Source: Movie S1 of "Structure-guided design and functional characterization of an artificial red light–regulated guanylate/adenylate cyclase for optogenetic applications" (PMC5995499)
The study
The authors fuse the light-sensing part of a bacterial phytochrome to a Synechocystis cyclase, study how the parts are coupled, and test the adenylate cyclase version, PaaC, in living C. elegans beside an earlier red light tool, IlaC22 k27.

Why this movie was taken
It is a representative locomotion recording of first-day adults, one per agar-filled well (WorMotel chip). By the labels, the top two full rows are PaaC, the third IlaC22 k27 and the fourth wild type (WT). Both enzymes are expressed in cholinergic motor neurons (unc-17 promoter). Images are monochrome; no fluorescent marker is shown. Light is green (intended as non-activating), red (activating), green, red, 5 min each; the word "Green" at top left in the first frame names the light. Methods give one image every 10 s; the movie legend says 10 min, probably an error. Playback is sped up 4-fold. No scale bar or clock is visible in the frames supplied.

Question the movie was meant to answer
How does the movement of worms in each row compare between green and red light, and between strains?

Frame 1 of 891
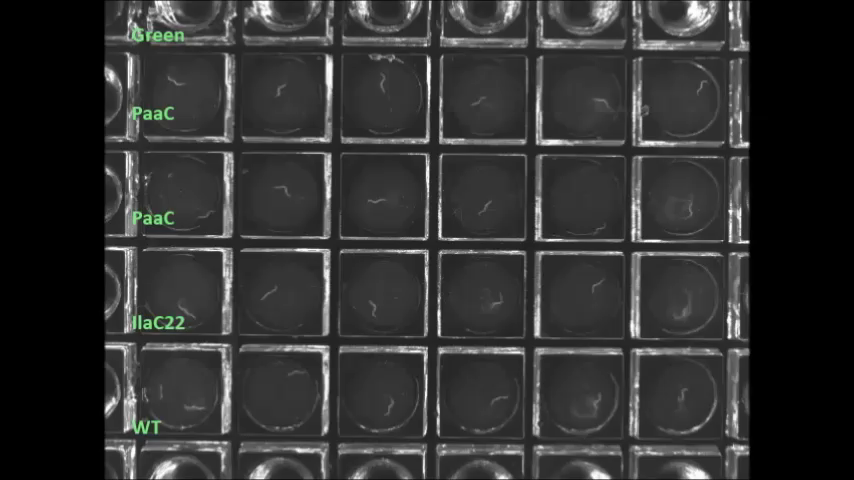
Each adult worm crawls by passing body bends along its length. Cholinergic motor neurons excite body-wall muscle on one side while, through GABA neurons, they help relax the opposite side. In C. elegans, work with other light-activated cyclases shows that cAMP in these neurons increases transmitter release and speeds locomotion, largely through protein kinase A.

PaaC and IlaC22 k27 put that second messenger under light control. Red light switches the phytochrome sensor, which activates the attached cyclase to make cAMP from ATP. The expected result is faster crawling in red that fades in green, as phosphodiesterases clear cAMP and the cyclase returns to its dark state. Wild-type worms lack the enzyme, so they report any response to the light itself, which matters because worms sense and avoid some wavelengths.

The worms are now at the start of the first green period, the intended baseline. Most bodies in all three strains hold shallow S-shaped bends, a posture consistent with working alternation between dorsal and ventral muscle; none is obviously coiled or contracted. Posture does not separate the strains here, and a single image cannot reveal speed. Nor can it exclude cyclase activity without red light, which might already raise movement in the transgenic rows.

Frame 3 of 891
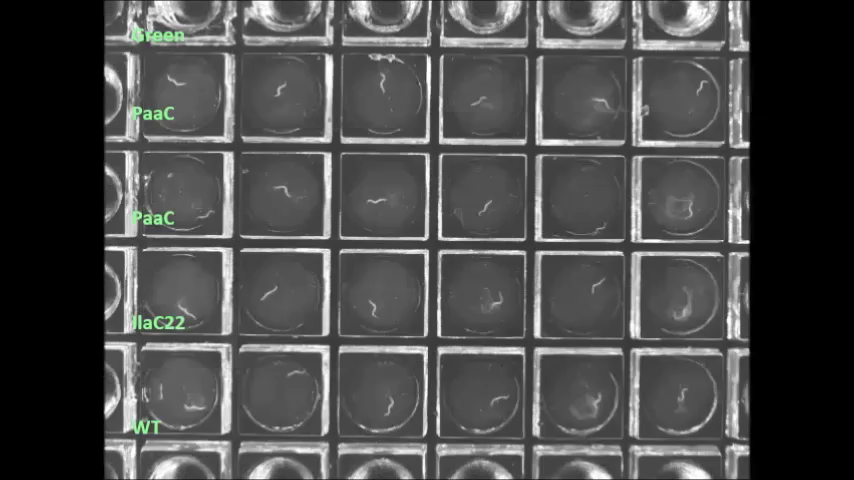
No worm measurably changes its body bends or position over this interval, in either transgenic strain or in wild type. This does not mean the motor circuit is silent. A crawling adult usually passes a bend along its body within a few seconds, so identical postures in every well at once, controls included, are better explained by too little real time passing. About 120 images spread over 891 frames gives roughly seven frames per image, so both frames probably show the same capture. The overall brightening also affects the plastic walls, so it is not a response of the worms.

The worms are still in the green baseline, and nothing here tests whether cAMP made without red light is raising transmitter release in the PaaC or IlaC22 k27 motor neurons. That test needs displacement across successive captures, compared with wild type under the same light.

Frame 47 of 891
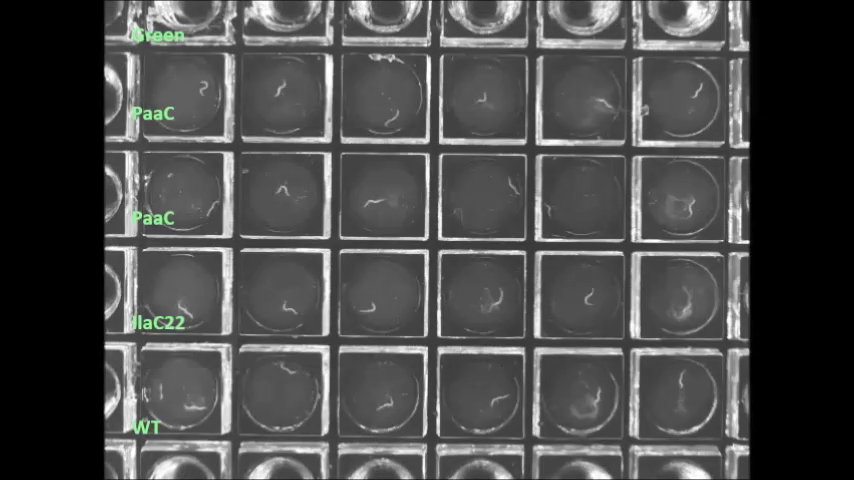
The motor circuit is now clearly driving travel, but in only some worms. Over roughly a minute (at 10 s per image), four of twelve PaaC animals cross or circle much of their wells, and one IlaC22 k27 animal leaves the centre for the edge. Most others, including all the wild types, bend in place or shift about a body length or less. One PaaC traveller and the IlaC22 k27 one briefly curl tightly, resembling the omega turns worms use to reorient.

This split resembles roaming and dwelling, states that serotonin and PDF neuropeptide signalling are known to govern, here perhaps around bacterial food. Alternatively, cyclase activity without red light may already be raising cAMP and acetylcholine release in the PaaC neurons. The excess of PaaC travellers fits that, but eight PaaC worms stay local and six controls are few, so chance remains possible. Because PaaC's baseline is not uniformly low, each worm's red response should be judged against its own green movement.

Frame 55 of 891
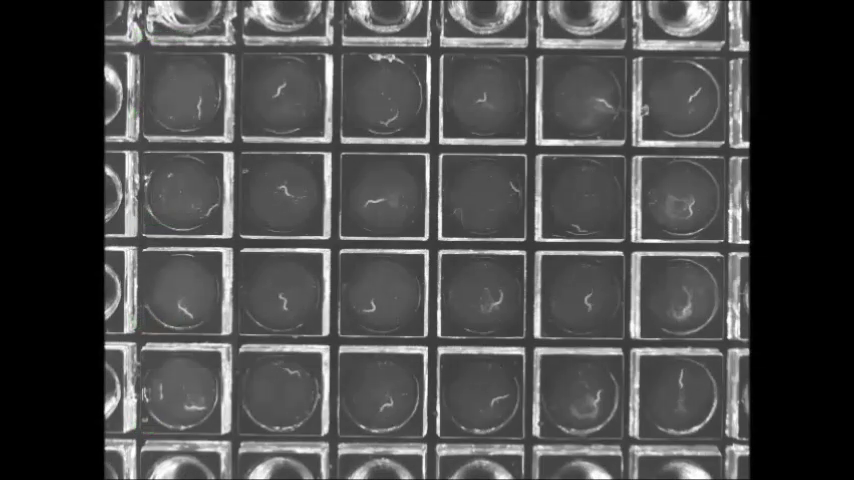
The motor circuit stays active in a few worms and nearly silent in the others, at a point that by timing is still the green baseline (the captions fade without a light change). Two PaaC animals make the largest moves in this single 10 s step: one straightens from a hook and advances about a body length, and another leaves the side of its well for the lower edge, nearly two body lengths. Adults here measure about 0.9 mm if the wells have the standard WorMotel spacing [PMC5484621], so these are roughly 0.1 and 0.17 mm/s, ordinary crawling for C. elegans.

The other ten PaaC worms hardly relocate, several holding almost the same bends. These animals have probably paused, with muscle tone holding the posture while no wave travels. Several IlaC22 k27 worms reshape their bends with little net travel, and wild types shift only slightly. So any cAMP made without red light does not force continuous locomotion in PaaC worms, leaving room for red light to increase movement.

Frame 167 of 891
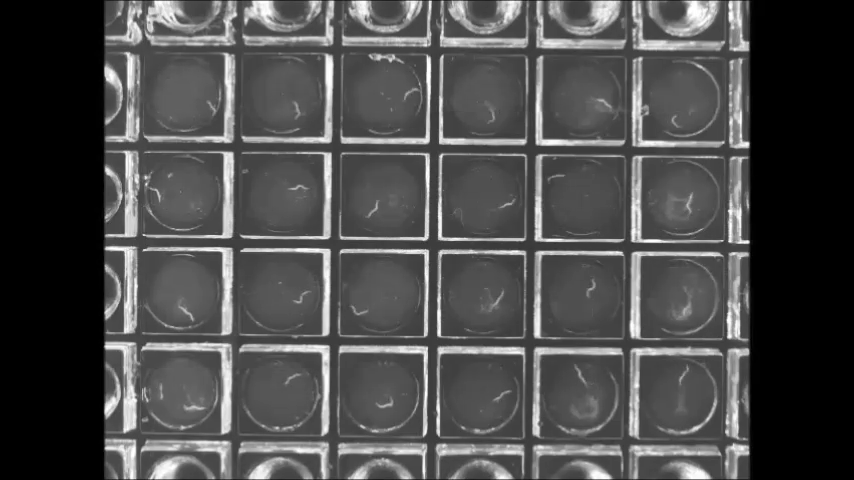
The motor circuit changes state within single animals over these roughly 150 s, which by timing are still green. Eight of twelve PaaC worms relocate by about a body length or more. Three travel far: one works around most of its well and recrosses it, one follows the lower rim to the opposite side and climbs, and one roams its whole well. Another moves about two body lengths early and then rests, and one drifts in from the side, folding into a tight loop near the end. Three more stay put for over a minute and a half, then leave; one of these also loops tightly first, probably a reorienting turn. Another PaaC worm rests, then turns and shifts slightly; the remaining three stay in place or shift locally.

IlaC22 k27 worms mostly bend in place, though one wanders around mid-well. Wild types stay local until one leaves its patch late in the interval.

Late departure in wild type as well suggests ordinary switching out of dwelling, without red light. The repeated PaaC excess of travellers makes some cyclase activity in green more plausible, but strain background or chance could also explain it. A red effect must exceed these spontaneous bouts.

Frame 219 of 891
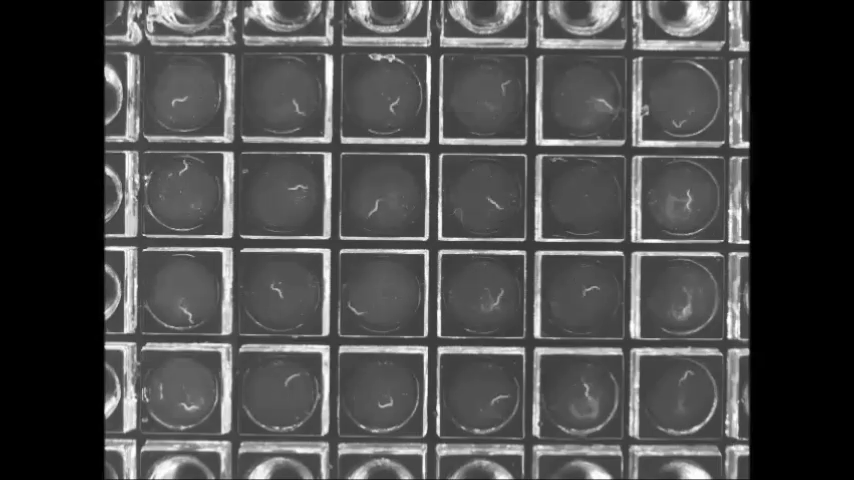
The PaaC motor circuits become more active late in the green period, with about six of twelve animals now travelling, though unevenly. Over roughly 70 s, one follows the rim of its well past several sides, one crosses to the upper edge, rests there for about 30 s, then leaves, and others reverse course or climb from a resting spot. At least four PaaC animals barely leave their places.

IlaC22 k27 worms mostly rebend locally, but one departs by about a body length at the end. Wild types also stay local; one folds, probably reorienting, then heads back toward its patch.

Three PaaC departures and the IlaC22 k27 one fall within the last 10 s or so. By timing, red light is still seconds away, so spontaneous bout switching is the simplest reading. With no light label here, a slightly earlier switch cannot be excluded. If red were driving them, the next captures should show previously still PaaC worms joining in, while wild types do not.

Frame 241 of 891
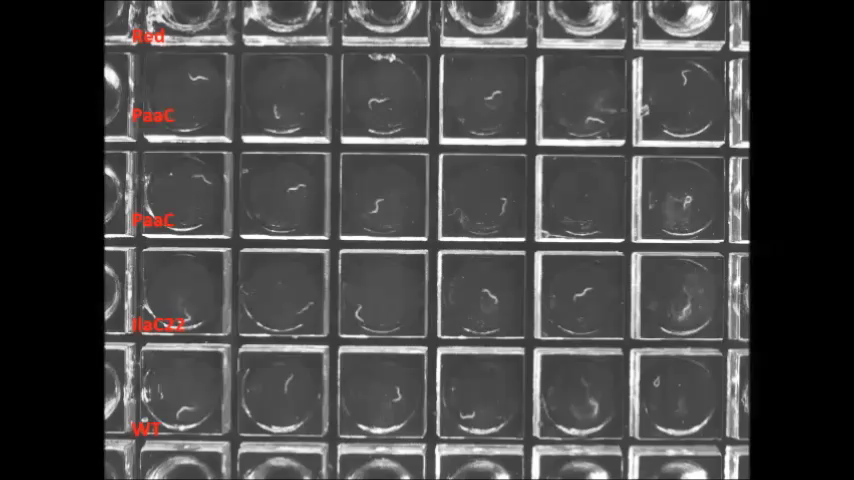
The label now reads red, so the light should be switching the phytochrome sensors and driving cAMP synthesis in the cholinergic neurons, but movement does not yet separate the strains cleanly. Across the label change, worms in every strain are displaced, about three wild types included, and several jump by one to two body lengths. The median shift, about 0.7 body length, is several times an ordinary 10 s step. The shown captures are therefore probably not consecutive, and this jump should not be read as a response to light; nor can time since red onset be read from here.

The two steps that follow are continuous. One PaaC worm covers more than two body lengths along the side to the upper edge, another advances well over one, and two more move by roughly half to one. The other PaaC worms in view mostly rebend, and one begins to coil. IlaC22 k27 and wild-type worms stay local, one wild type folding tightly.

This is a modest PaaC lead, carried partly by worms that were already roaming. General recruitment of resting PaaC worms is not evident in this short stretch.

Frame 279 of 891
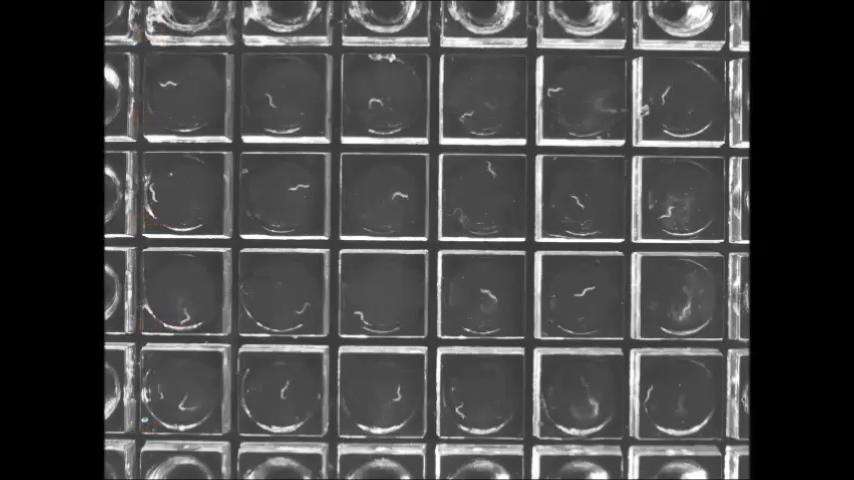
The separation expected under red light is now emerging, in PaaC only. Over roughly 50 s, about nine of twelve PaaC worms travel about a body length or more: one circles its well, one follows the upper rim round to the side, one heads steadily for the opposite upper corner, and one unfolds from a tight loop and moves off. One PaaC worm barely moves, and two only rebend or shuttle back and forth.

Wild types see the same light yet stay mostly local, apart from one that uncurls and relocates, so a general response to red explains the PaaC activity poorly. cAMP building in the cholinergic neurons, with kinase signalling raising acetylcholine release, fits better. Still, the gain over about six travellers in late green is modest and some were already roaming.

IlaC22 k27 worms mostly hold their places, one briefly curling tightly. Their enzyme may be less active or less abundant here, or a response may come later. The unresponsive PaaC worms perhaps reflect uneven expression or persistent dwelling.

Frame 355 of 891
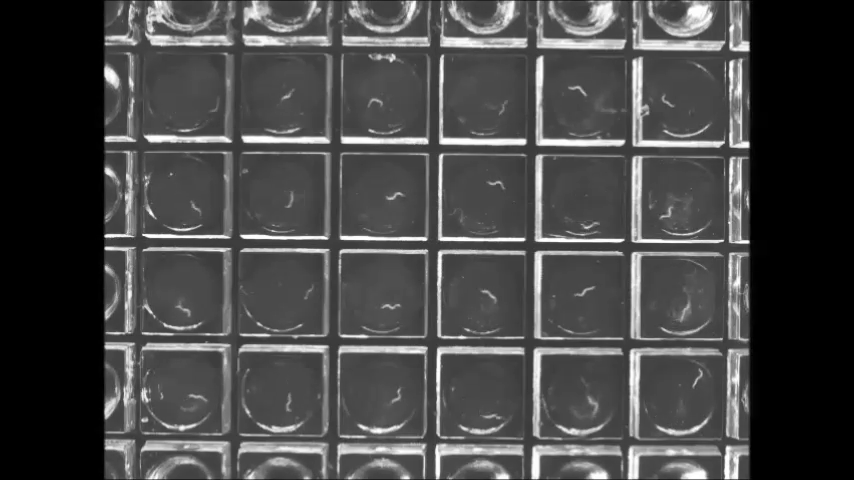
Red light is still on, but the PaaC lead shrinks as wild types become more mobile. Over roughly 100 s, three PaaC worms roam widely: one laps its well and recrosses it, one crosses its well repeatedly, and one turns back and forth near one side before crossing to the other. Four or five more move about a body length or more, some only after a long rest. The wide roamers cover about seven to nine body lengths, under 0.1 mm/s, so this is ordinary crawling that is sustained rather than fast. About four others barely relocate, so any cAMP they make does not override dwelling.

One IlaC22 k27 worm folds, then advances over a body length and stops; another edges about as far and a third holds a tight loop before opening. Three of six wild types also relocate, one rounding its lower rim and climbing the far side over some six body lengths.

Average travel is now about 0.3 body length per 10 s in PaaC, carried by its few roamers, and about 0.24 in wild type; the typical worm of each strain moves about equally. Raised cAMP prolonging cholinergic drive could explain the PaaC roamers, but here a response to red light itself, or spontaneous roaming in wild type, could produce much the same activity.

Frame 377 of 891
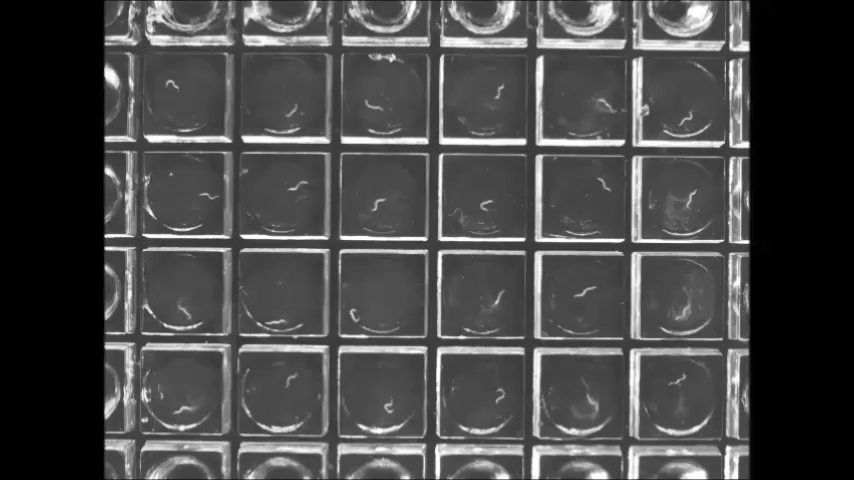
The sudden shift of many worms in the first step here is a break in the recording order, not a burst of movement. PaaC, IlaC22 k27 and wild-type worms all land about a body length from where they were, and their new positions fit those at the end of the first green period much better than those just shown. These captures therefore probably come from the first moments of red, with those shown before them taken later.

Read that way, the motor circuits begin red without an immediate change. Over the next 20 s or so, only two PaaC worms travel: one climbs the side of its well and one crosses the upper part, each about two body lengths. The other ten mostly rebend or stay still. One IlaC22 k27 worm drops more than a body length to its lower rim and another folds. Wild types stay local, two of them bending sharply, perhaps to reorient.

If the phytochrome switches promptly, cAMP made in these first seconds is not yet enough to start resting PaaC worms. That would fit a delay while cAMP and kinase signalling build, though dwelling signals may simply prevail.

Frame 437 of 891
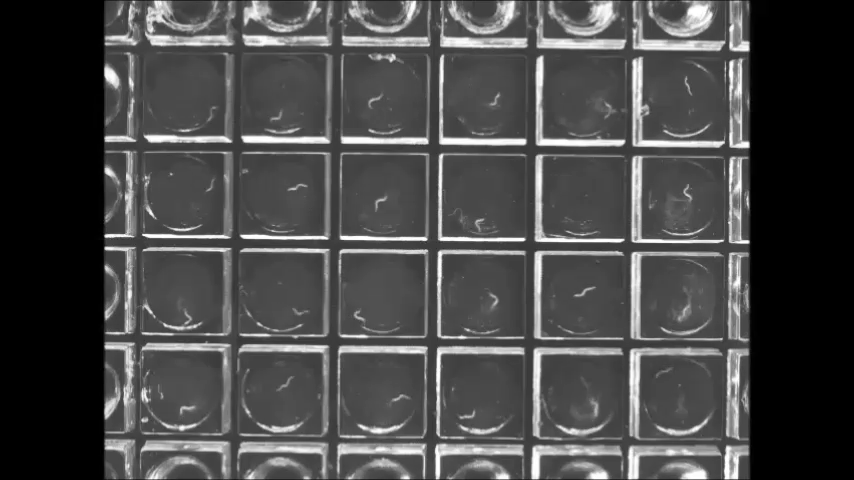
PaaC motor circuits show no general increase over these roughly 80 s, which now prove to be early red rather than late. The worms finish in almost the same places and bends that they held when the red label first appeared, in every strain, so this stretch leads into those captures. In true order, red therefore begins with this quieter phase and the broad PaaC travel comes later, about two to three minutes into red.

Only two PaaC worms roam widely here. One crosses its well and circles back along the lower side; the other works down and up the side and along the upper edge until it is lost from view. Three more move one to two body lengths; about seven stay local. Two of six IlaC22 k27 worms travel, one looping up from its lower rim and one shuttling along the rim and back, and about three of six wild types relocate by roughly a body length or more after sharp bends, which supports reading those bends as reorienting turns.

The delay would fit cAMP and kinase signalling gathering over a minute or two before acetylcholine release rises. The number of PaaC travellers here is no greater than in late green, so an immediate red response is not supported, and spontaneous bouts could also produce the later rise.

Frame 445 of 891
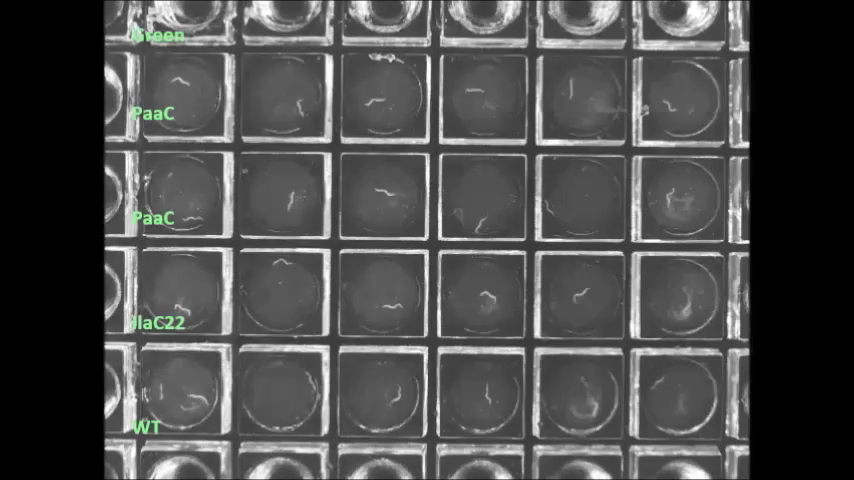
Green light has returned, so direct red drive on the phytochromes has stopped. The cyclase may nevertheless stay active for a while, because related bacterial phytochromes relax to their dark state over anything from about 20 s to more than an hour [PMC6433076], and cAMP and kinase signalling can outlast the enzyme.

The captures just shown came early in red, so the apparent leap of many worms at this switch is again not real travel. Against the captures that really close the red period, most resting worms keep their places: four of twelve PaaC worms have moved about two body lengths, the others less than one. One of six IlaC22 k27 worms has reached its upper side, and three of six wild types have moved one to two body lengths.

Those distances are long for a single 10 s step, so a pause in recording probably separates the two lights. Movement across it is as common in wild type as in PaaC, and nothing here reports how quickly the cyclase switches off. The test of reversal is whether PaaC travel falls over the coming captures more than wild-type travel does.

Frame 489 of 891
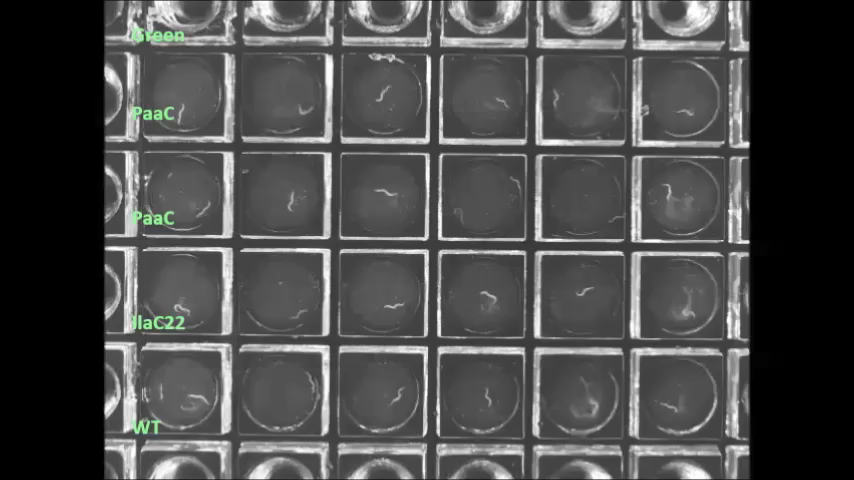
PaaC motor circuits show no clear slowdown over roughly the first minute of renewed green. Five of twelve PaaC animals travel more than a body length. One of them sweeps over the top of its well, down and along the bottom, at least seven body lengths in all. Another climbs from the lower rim to the far side, and a third coils twice, probably reorienting, before advancing. The other seven rebend or stay put. One of six IlaC22 k27 worms makes a long trip, and one wild type leaves its rim and turns back.

If PaaC's light-activated state reverts slowly, as it does in some related phytochromes, the cyclase may still be making cAMP, and kinase targets may stay phosphorylated. Green light itself might also hold some of the sensor active. Equally, these could be habitual roamers, as PaaC also led in the first green period. Reversal is not yet shown.

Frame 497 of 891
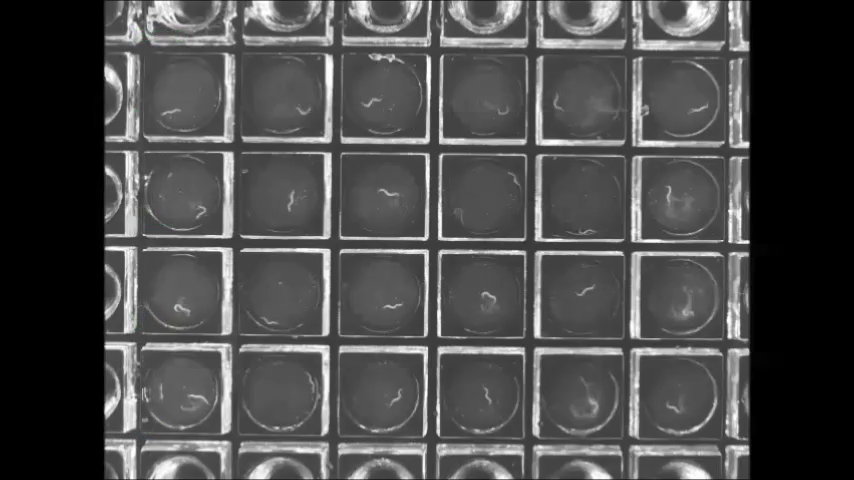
The motor circuits keep a few animals crawling while most of the others hold position, so over about 10 s of what is by timing still green light, no reversal is visible. One of twelve PaaC worms rounds a lower corner of its well and advances about one and a half body lengths. Three others swing round or advance by roughly half a body length or a little more, and two bend into hooks with little net travel, perhaps the start of a turn. The remaining six barely move. One IlaC22 k27 worm runs along the bottom of its well about as far as the fastest PaaC animal, roughly 0.15 mm/s if adults are 1 mm long, while wild types only rebend slightly or stay put.

Lingering cAMP or kinase signalling could sustain the PaaC movement, but a single step cannot separate that from ordinary roaming. The IlaC22 k27 run shows only that its motor circuit can drive quick travel, so that strain's general quietness is not an inability to crawl.

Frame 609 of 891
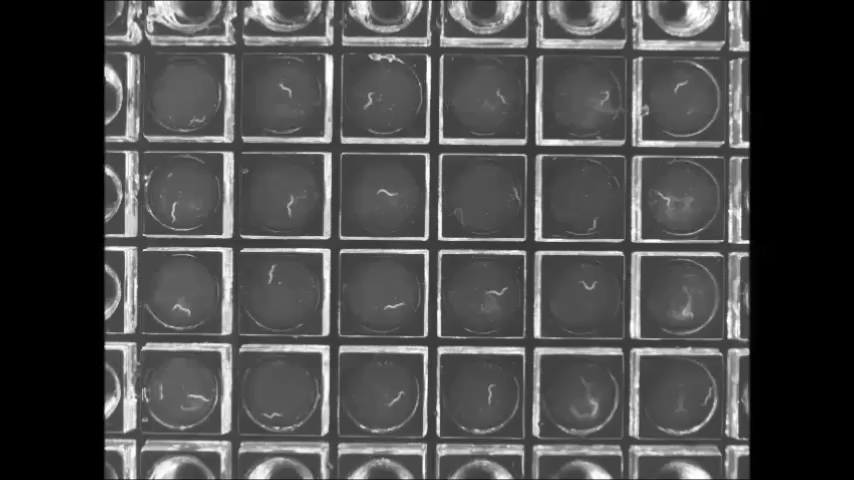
The PaaC motor circuits show no sign of winding down, although by timing green light has now lasted over three minutes. Over roughly 150 s, eight of twelve PaaC worms relocate by a body length or more. Three roam nearly their whole wells, two move early and then settle, and two cross their wells only after resting for about a minute or more. Four stay local. In a similarly long stretch of the first green period, before any red light, about eight also relocated, so the number of active animals has returned to, or never left, its baseline; total travel is only slightly greater.

Red-driven cAMP that was simply being cleared should leave fewer worms starting to move, so the late departures point to spontaneous switching from dwelling to roaming. Slow phytochrome reversion or cyclase activity in green could still support them. One IlaC22 k27 worm roams widely, another shifts about a body length and two of six wild types relocate, so roaming needs no cyclase, yet PaaC's lead persists. It therefore looks more like a strain or baseline difference than a response quickly reversed by green.

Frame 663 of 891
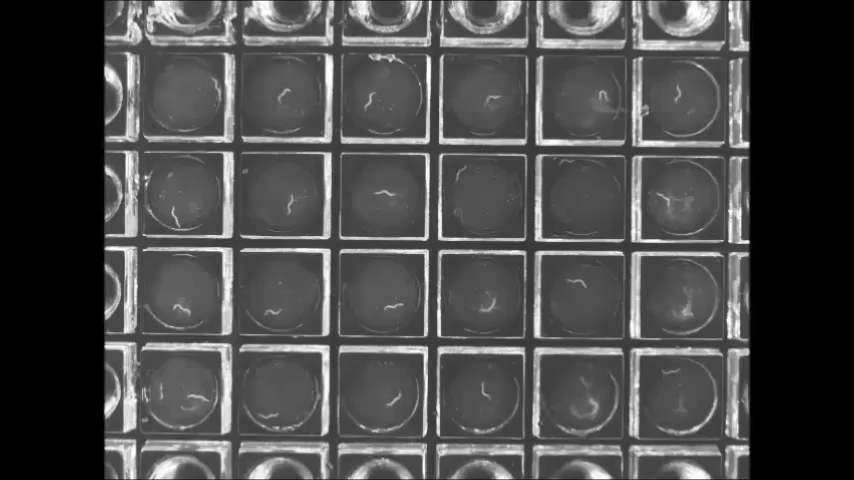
Travel in the PaaC rows has narrowed to a few roaming worms over roughly 70 s, by timing at the very end of green. Only three of twelve range widely: one climbs the side of its well to the top and turns back, while the other two cross nearly the whole well, reversing direction on the way. Two more advance about a body length and return; the other seven rebend or stay put.

One of six IlaC22 k27 worms circles most of its well, and one wild type follows its upper rim for about two body lengths. The proportions of far travellers are now similar in all strains, which weakens my last claim of a persistent PaaC lead.

Slow cyclase deactivation and cAMP clearance could cause this late decline, but PaaC travel also dropped during red, so spontaneous dwelling remains plausible. If red now returns, recruitment of these quiet PaaC worms would be informative.

